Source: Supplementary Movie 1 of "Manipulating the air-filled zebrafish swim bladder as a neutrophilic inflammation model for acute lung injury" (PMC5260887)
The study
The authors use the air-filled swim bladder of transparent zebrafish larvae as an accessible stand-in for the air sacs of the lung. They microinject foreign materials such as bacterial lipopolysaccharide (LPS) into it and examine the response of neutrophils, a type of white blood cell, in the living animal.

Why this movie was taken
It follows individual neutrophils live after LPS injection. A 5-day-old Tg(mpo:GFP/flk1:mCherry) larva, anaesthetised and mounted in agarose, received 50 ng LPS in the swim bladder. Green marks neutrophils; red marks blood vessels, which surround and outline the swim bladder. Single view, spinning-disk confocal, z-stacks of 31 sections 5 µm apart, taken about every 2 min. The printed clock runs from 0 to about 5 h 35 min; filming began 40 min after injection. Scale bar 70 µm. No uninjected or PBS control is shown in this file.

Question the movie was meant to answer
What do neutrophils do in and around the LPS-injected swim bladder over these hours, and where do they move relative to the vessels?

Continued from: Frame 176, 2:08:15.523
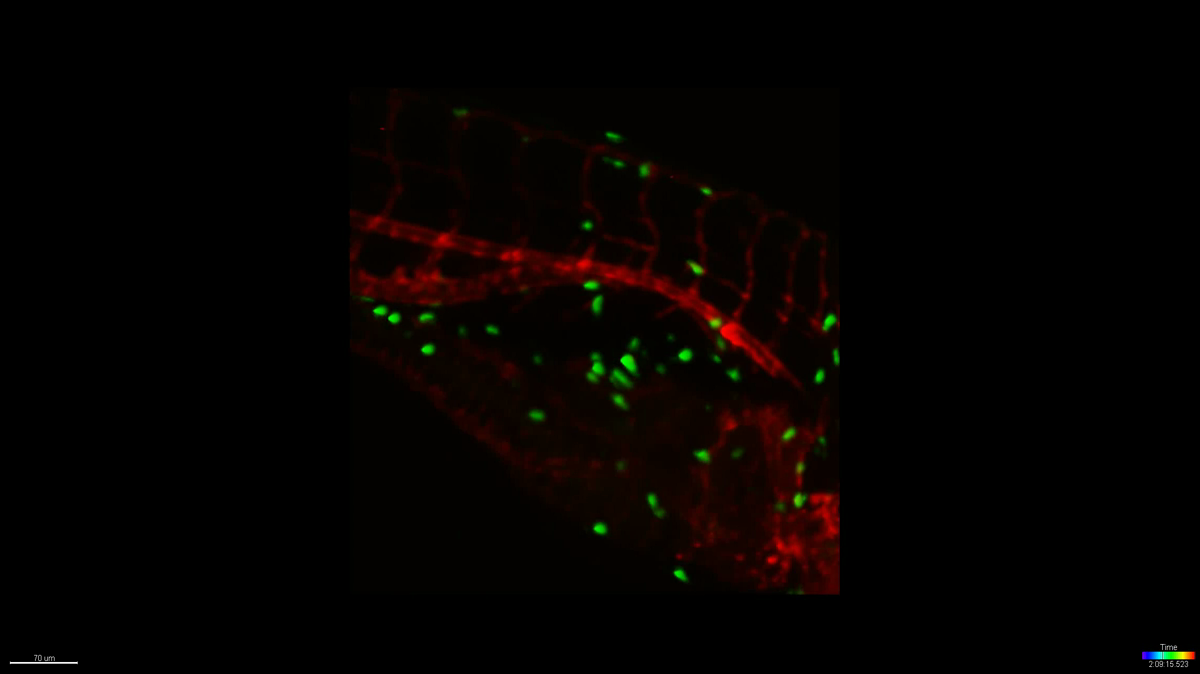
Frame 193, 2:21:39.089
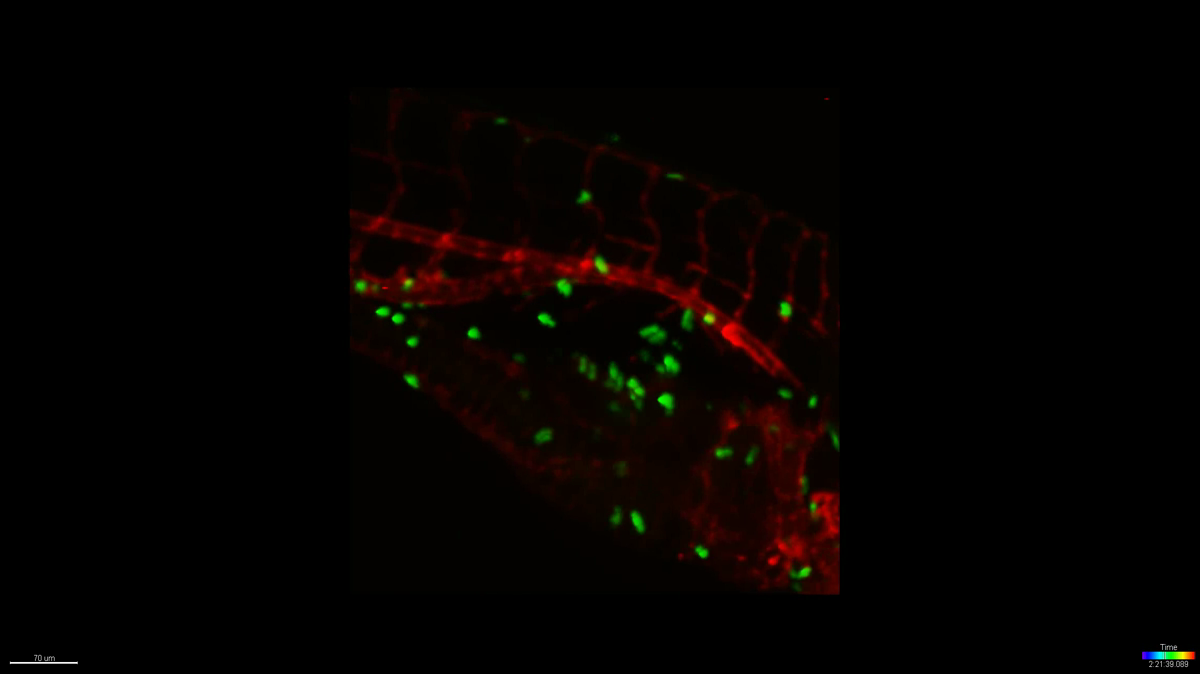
The neutrophil I proposed as a stationary cue source resumes crawling, which weakens that idea. The bright cell (or overlapping pair) holds position until about 2:13, then apparently travels roughly 60 µm toward the vascular tangle at about 7 µm/min. Neighbours loosen and regather behind it as a slanting chain rather than closing tightly around it. They may be following it, or all may be responding to a gradient or crawling along the same wall surface. A second group forms nearer the roof, but the number over the bladder shows no lasting rise and stays near 13–14; at 2:20 many cells appear doubled because tissue moved during the stack.

At the trunk vessel, a dorsal neutrophil descends, overlaps it by 2:16 and probably emerges on the bladder side, again suggesting recruitment through tissue. Another descends beside an intersegmental vessel onto the trunk vessel, while the long-attached cell stays put. Traffic remains two-way: one neutrophil near the tangle climbs into the somites, and the pair at the opposite end hardly moves.

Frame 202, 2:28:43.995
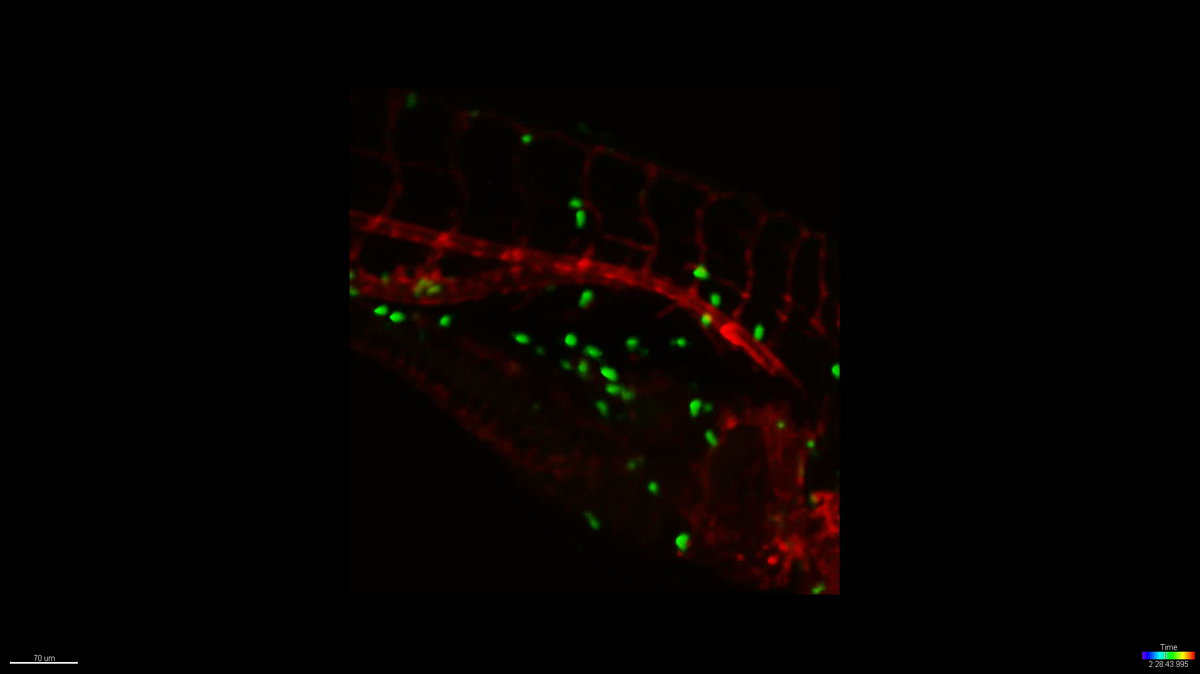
Neutrophils over the bladder separate from the cell they seemed to be trailing, so my idea that they might be following it now looks weak. The bright cell (or overlapping pair) continues alone toward the vascular tangle at about 4 µm/min, slower than before. Meanwhile the others scatter and regather by 2:28 as a loose slanting group of about seven at mid-bladder, without a clear gain in number. A cue retained at mid-bladder, or brief neighbour signals, would fit better than a moving source.

Traffic across the trunk vessel is brisk and leans dorsally. One neutrophil from under the roof and another from near the tangle each cross into the somite side within about five minutes. At an intersegmental vessel's base, a roof cell and a dorsal cell meet on the trunk vessel and apparently swap sides. All were visible in tissue beforehand, suggesting perivascular crossing rather than exit from blood. A somite neutrophil crawls at roughly 13 µm/min toward this vessel, while the long-attached cell stays put, perhaps held by adhesion.

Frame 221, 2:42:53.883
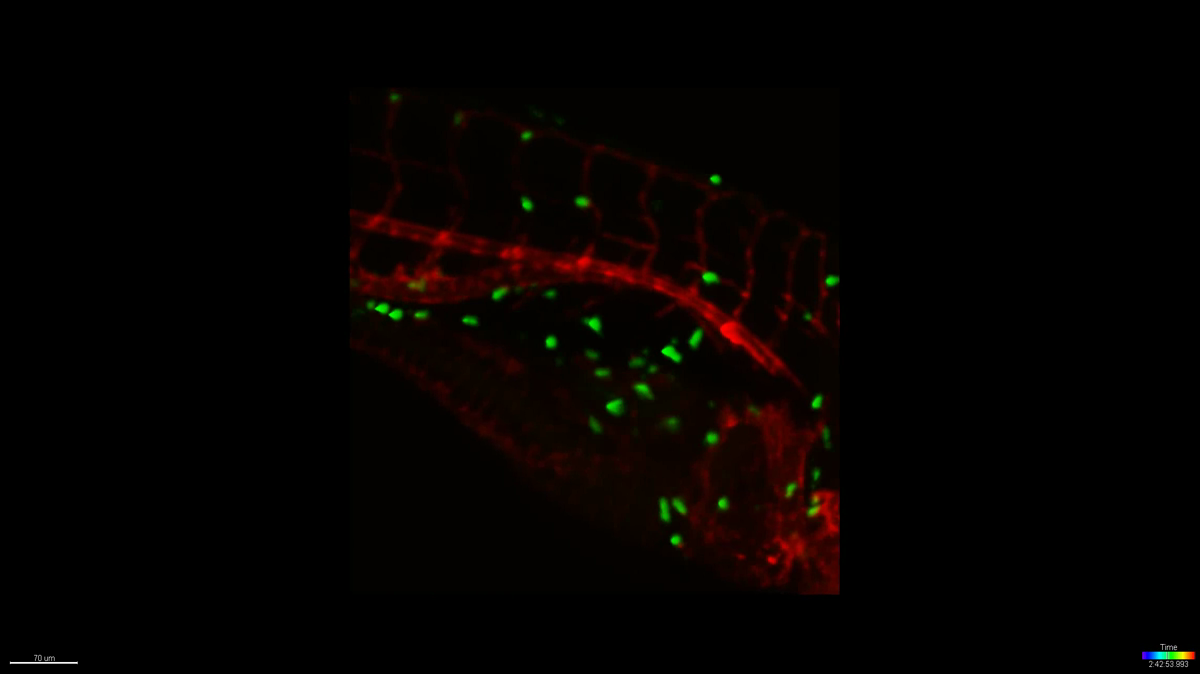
Neutrophils over the bladder shift toward the vascular tangle and then scatter, with no clear gain in number. The slanting group breaks up, several cells pack closer to the tangle by about 2:34–2:39, and by 2:42 they spread out. A moving gathering point fits brief neighbour signals better than the retained mid-bladder cue I favoured, though chance contacts remain possible.

At the trunk vessel, the long-attached cell probably lets go. A neutrophil from the somite side joins it by 2:32, they touch for several minutes, then one ends up dorsally and another beneath the roof. Which went where is unclear, but adhesion was evidently reversible.

Other neutrophils answer different cues. One climbs along an intersegmental vessel to the dorsal margin at roughly 8 µm/min, away from the bladder. Below, scattered cells converge on the tangle's lower edge, one at about 10 µm/min. At the opposite end, a third cell joins the nearly still pair, while the file toward the bladder re-forms.

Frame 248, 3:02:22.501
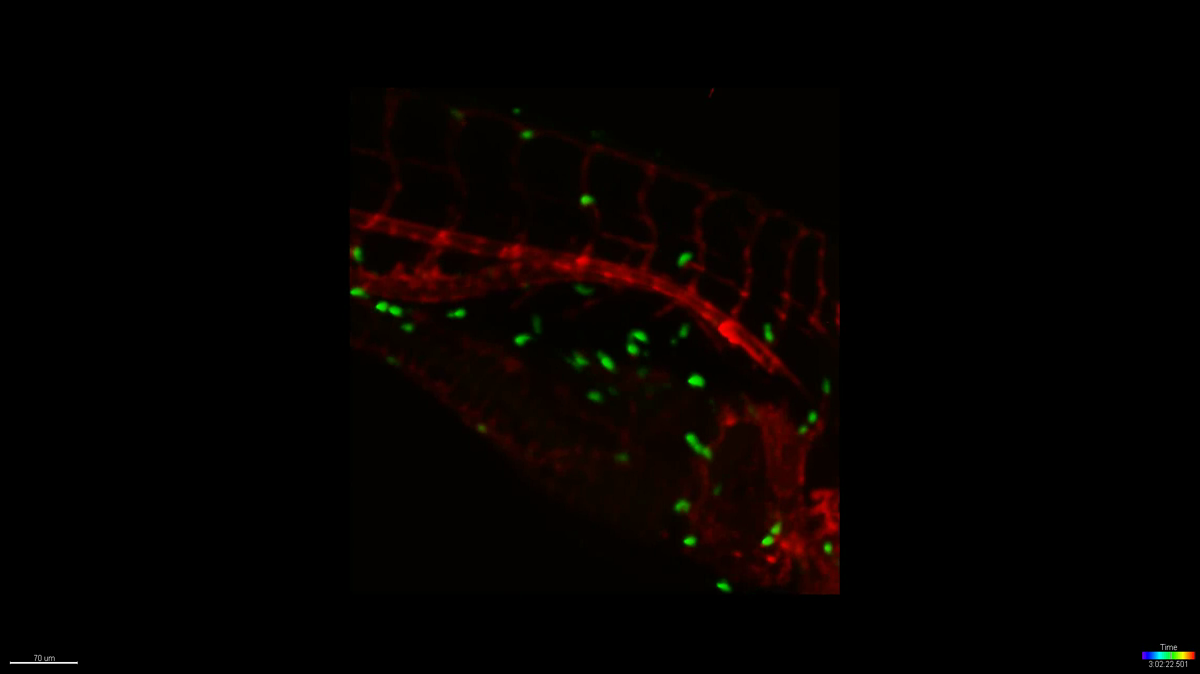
Neutrophils over the bladder regroup and then divide, with some apparently leaving toward the vascular tangle. Cells pack at mid-bladder by about 2:48, then stretch within four minutes into a slanting chain of eight or more. By 2:55 the chain has broken in two. One part stays at mid-bladder while three or four cells reach the tangle's bladder-facing edge, where a touching pair remains at 3:02. I treated this junction mainly as a source of bladder neutrophils, but it now looks like a two-way route. Such departure could reflect a waning cue, reverse migration or ordinary patrolling.

Exchange across the trunk vessel continues. One neutrophil starts beneath it, overlaps it and emerges dorsally over about ten minutes, at roughly 4 µm/min, which favours crawling around the vessel over exit from blood. Meanwhile, another descends from the dorsal margin almost to this vessel at about 8 µm/min, and a stretched somite cell apparently moves faster still. The pair at the opposite end stays almost still, so responsiveness continues to vary between cells.

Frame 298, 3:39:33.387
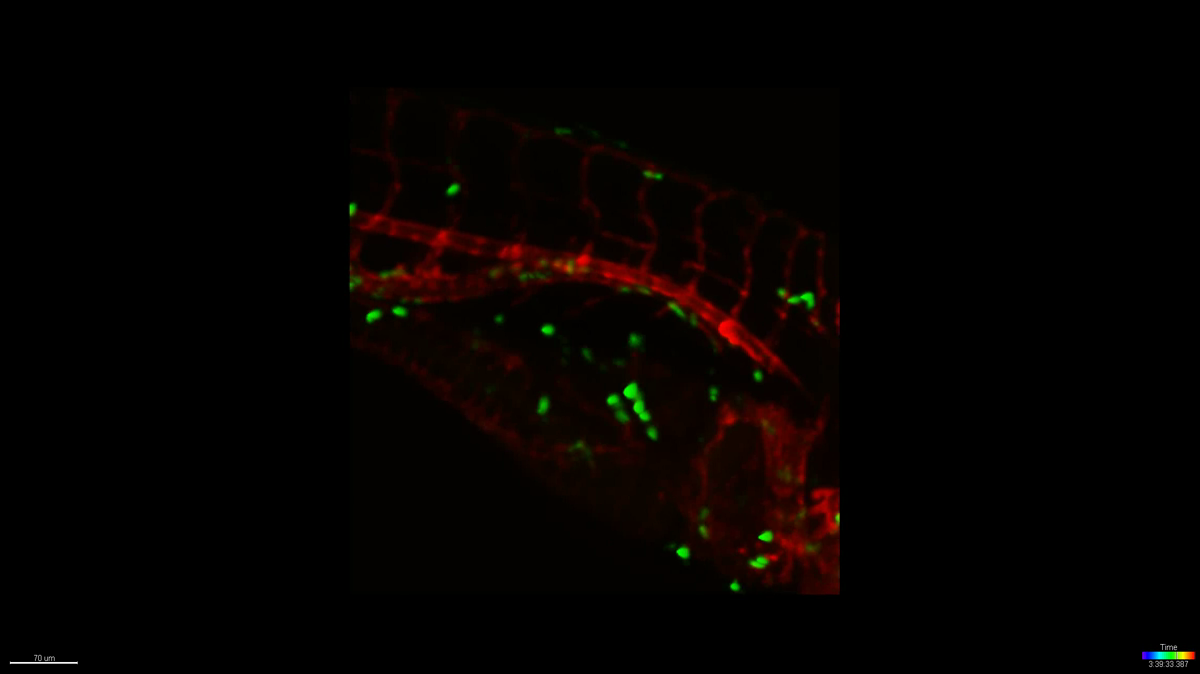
Neutrophils over the bladder go through more gather-and-release cycles while their number falls, from about 12 to 9, roughly half the earlier peak. They cluster at mid-bladder by about 3:07 and string out from roof to middle by 3:20. By 3:27 a small clump sits beneath the roof with a row below it, and by 3:39 about six cells form a tight chain farther from the roof. Clustering therefore continues as cells thin out. The shifting assembly point again favours brief neighbour signals over one fixed LPS deposit, though crowding on a wall surface could look similar.

Meanwhile the trunk vessels gain many dim, often stretched GFP-positive cells along their ventral side, from about 4 to more than 10 per frame after roughly 3:13. Bright neutrophils don't brighten in parallel, so a change in display is unlikely. The dim cells are probably neutrophils crawling on or inside the wall, or weakly marked cells in the kidney, which lies beside these vessels; projection can't decide.

At least one cell remains at the tangle's bladder-facing edge until about 3:32, so that edge may hold neutrophils as well as pass them. The pair at the opposite end rearranges, so its arrest was temporary. A somite cell apparently descends to the trunk vessel at 8–10 µm/min, then climbs away by 3:39, consistent with patrolling.

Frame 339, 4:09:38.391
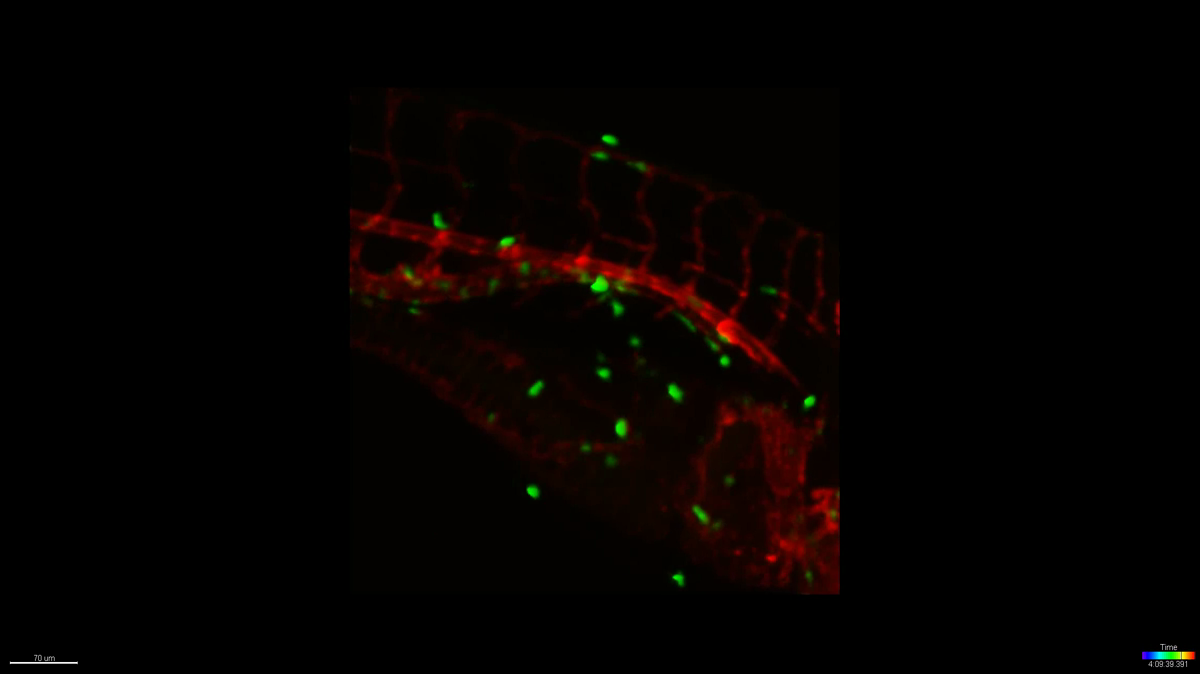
Neutrophils over the bladder break up their chain within about five minutes and become sparse: about 6 remain by four hours, against 9 at the start of the interval. A few contacts and loose groupings appear, including three bright cells near 3:56 where the lower bladder overlaps the gut, but by 4:09 mostly single cells are spread from roof to gut. The attracting or clustering signal may be weakening. Departure is likely, since cells now lie below the bladder and along vessels, but movement out of the imaged depth or loss of cells would look similar.

Dim cells stay numerous along the ventral trunk vessel, about a dozen or more per frame, though most change position between frames. Motile or circulating cells would explain that better than fixed tissue fluorescence.

A bright cell on the dorsal side of the trunk vessel probably crosses to beneath the roof between about 3:49 and 3:54, at roughly 10 µm/min, so entry through tissue continues. Farther toward the opposite end, one somite cell descends past the upper trunk vessel, and a second follows a similar path at about 8 µm/min, suggesting a shared perivascular route.

The lower tangle largely empties. Below the gut, neutrophils spread away from the tangle, one at about 4 µm/min, so some apparently patrol past the bladder rather than gather at it.

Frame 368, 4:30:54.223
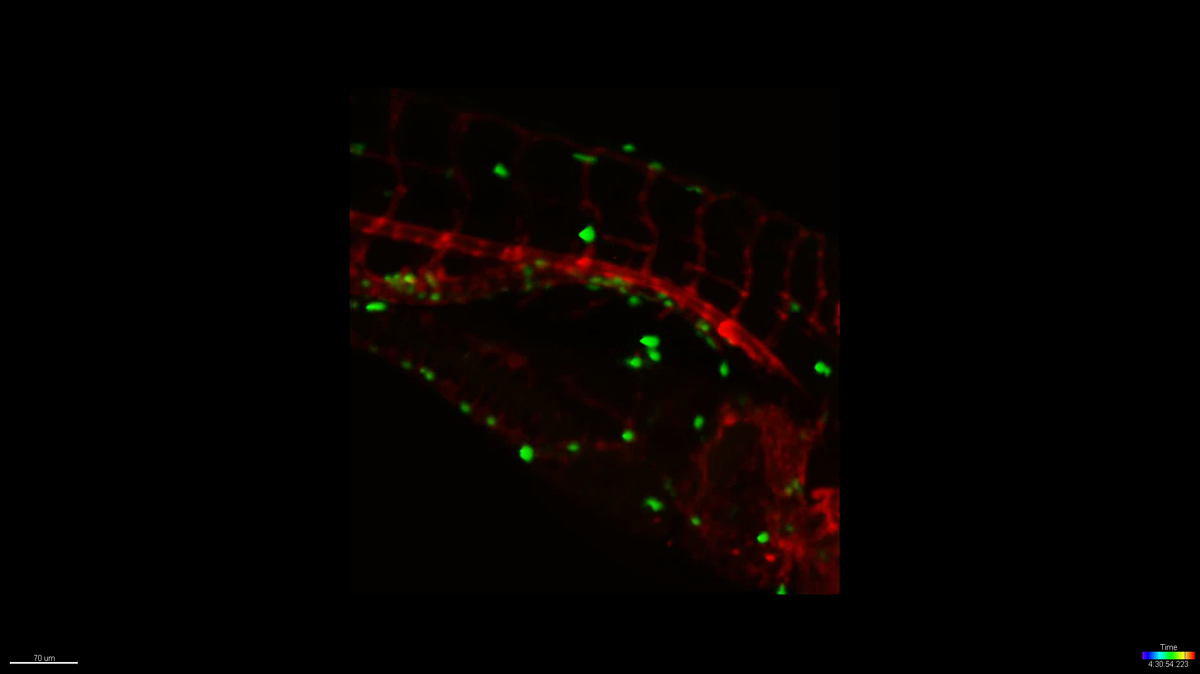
Neutrophils over the bladder stay sparse, about 6 or 7, while some regroup near the roof. Singles are scattered until about 4:16. Three then draw into a line by 4:27 and a touching clump by 4:30, so clustering persists, though smaller than in earlier cycles. This still fits a brief neighbour signal, but chance contact among so few cells is equally possible.

At the trunk vessel, a bright neutrophil beneath the roof overlaps the vessel, probably meeting a dorsal cell there by 4:16. One then emerges dorsally and reaches the base of an intersegmental vessel. Its identity is ambiguous, but the slow passage favours perivascular crawling over exit from blood. Another climbs away from the trunk vessel into the somites.

Small dim cells stay collected along the ventral trunk vessel. Others appear intermittently along the gut's ventral margin, where a subintestinal vein would run: a row shows at 4:20, mostly vanishes, then returns longer by 4:30. Such rapid turnover suggests cells carried or rolling in small vessels, or one moving cell captured repeatedly. I read similar dim cells as crawling, which now seems less certain.

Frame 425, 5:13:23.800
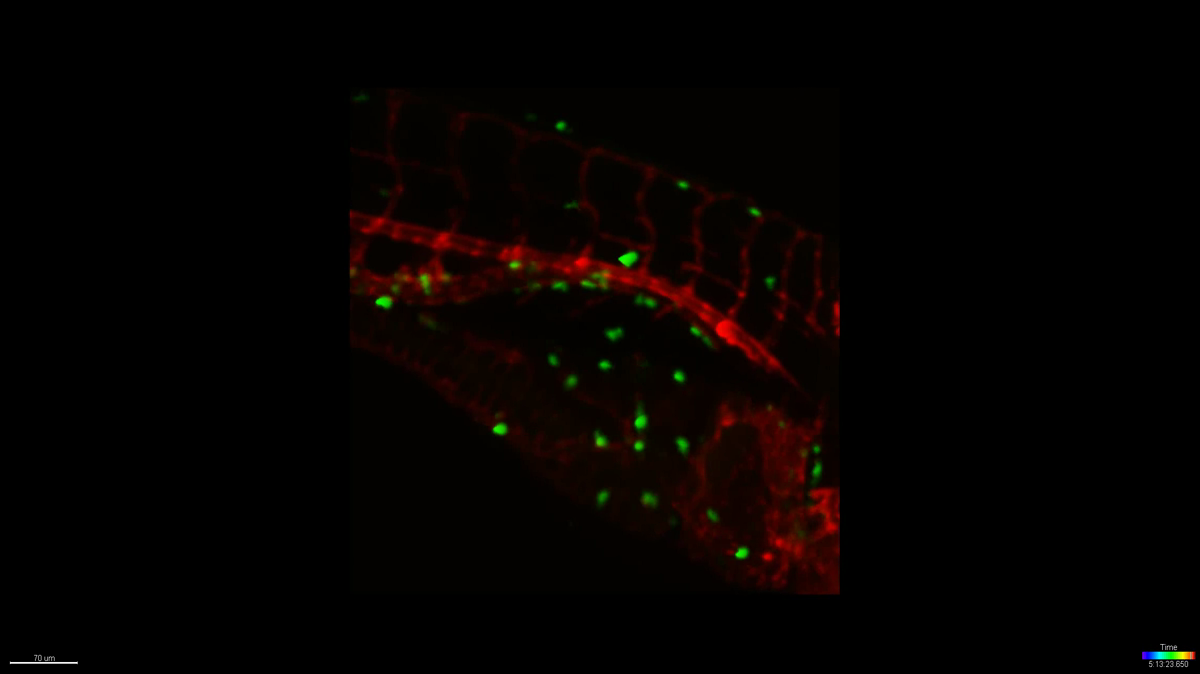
Neutrophils become a little more numerous over the bladder, from about 5 or 6 to 8, and more clearly over the gut just below it. The clump loosens by 4:38, and by 5:04 roughly five form a loose mid-bladder group with a file below them. By 5:13 about a dozen are spread from roof to gut. The file suggests arrival from below, but cells rising from another depth could look the same. The bladder still holds fewer than half its peak number, so this is a small renewed gathering several hours after LPS.

One bright cell probably leaves the clump, crawls along the roof at about 6 µm/min, crosses the trunk vessel by 4:52, enters the somites, then returns to its dorsal side by 5:13. Starting over the bladder, it exemplifies departure rather than exit from blood. Another climbs from an intersegmental vessel to the dorsal margin.

At 4:36 about nine small round signals line the gut's ventral margin, mostly 20–25 µm apart, and are largely gone by 4:40; a shorter row lies along an intersegmental vessel at 4:45. Such beaded, brief rows along vessels are the best sign here of neutrophils carried in blood, either several cells or one captured repeatedly as the stack was taken.

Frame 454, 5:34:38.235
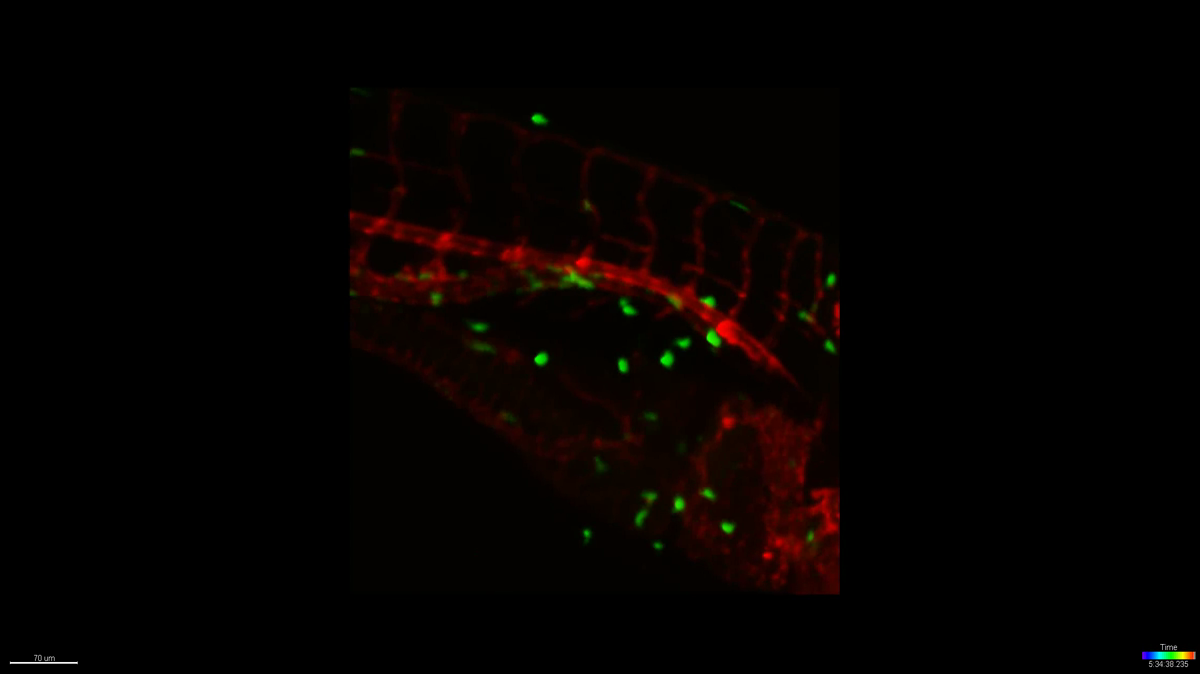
Neutrophils sort into upper and lower groups: about seven remain over the bladder, mostly near its roof, while others lie below it toward the vascular tangle's lower edge. Several pack loosely below the bladder, beside the tangle, by about 5:17. Three gather below the roof by 5:31, and by the end five or six form a loose row there. A renewed local cue or a shared wall surface could explain this, but the bladder's number stays well below its early peak.

The bright neutrophil at the dorsal side of the trunk vessel probably crosses beneath the roof within four minutes, then follows the vessel toward the tangle at about 8 µm/min. If it is the same cell, what I called departure was a round trip through tissue. Another neutrophil lingers near the gut's ventral margin, then apparently crawls inward at about 9 µm/min.

Dim cells still line the ventral trunk vessel, about a dozen per frame. Six hours after LPS, neutrophils remain motile, regroup briefly and move both ways around vessels. Exit from blood is never clearly resolved, and without a control, LPS cannot be separated from wounding.

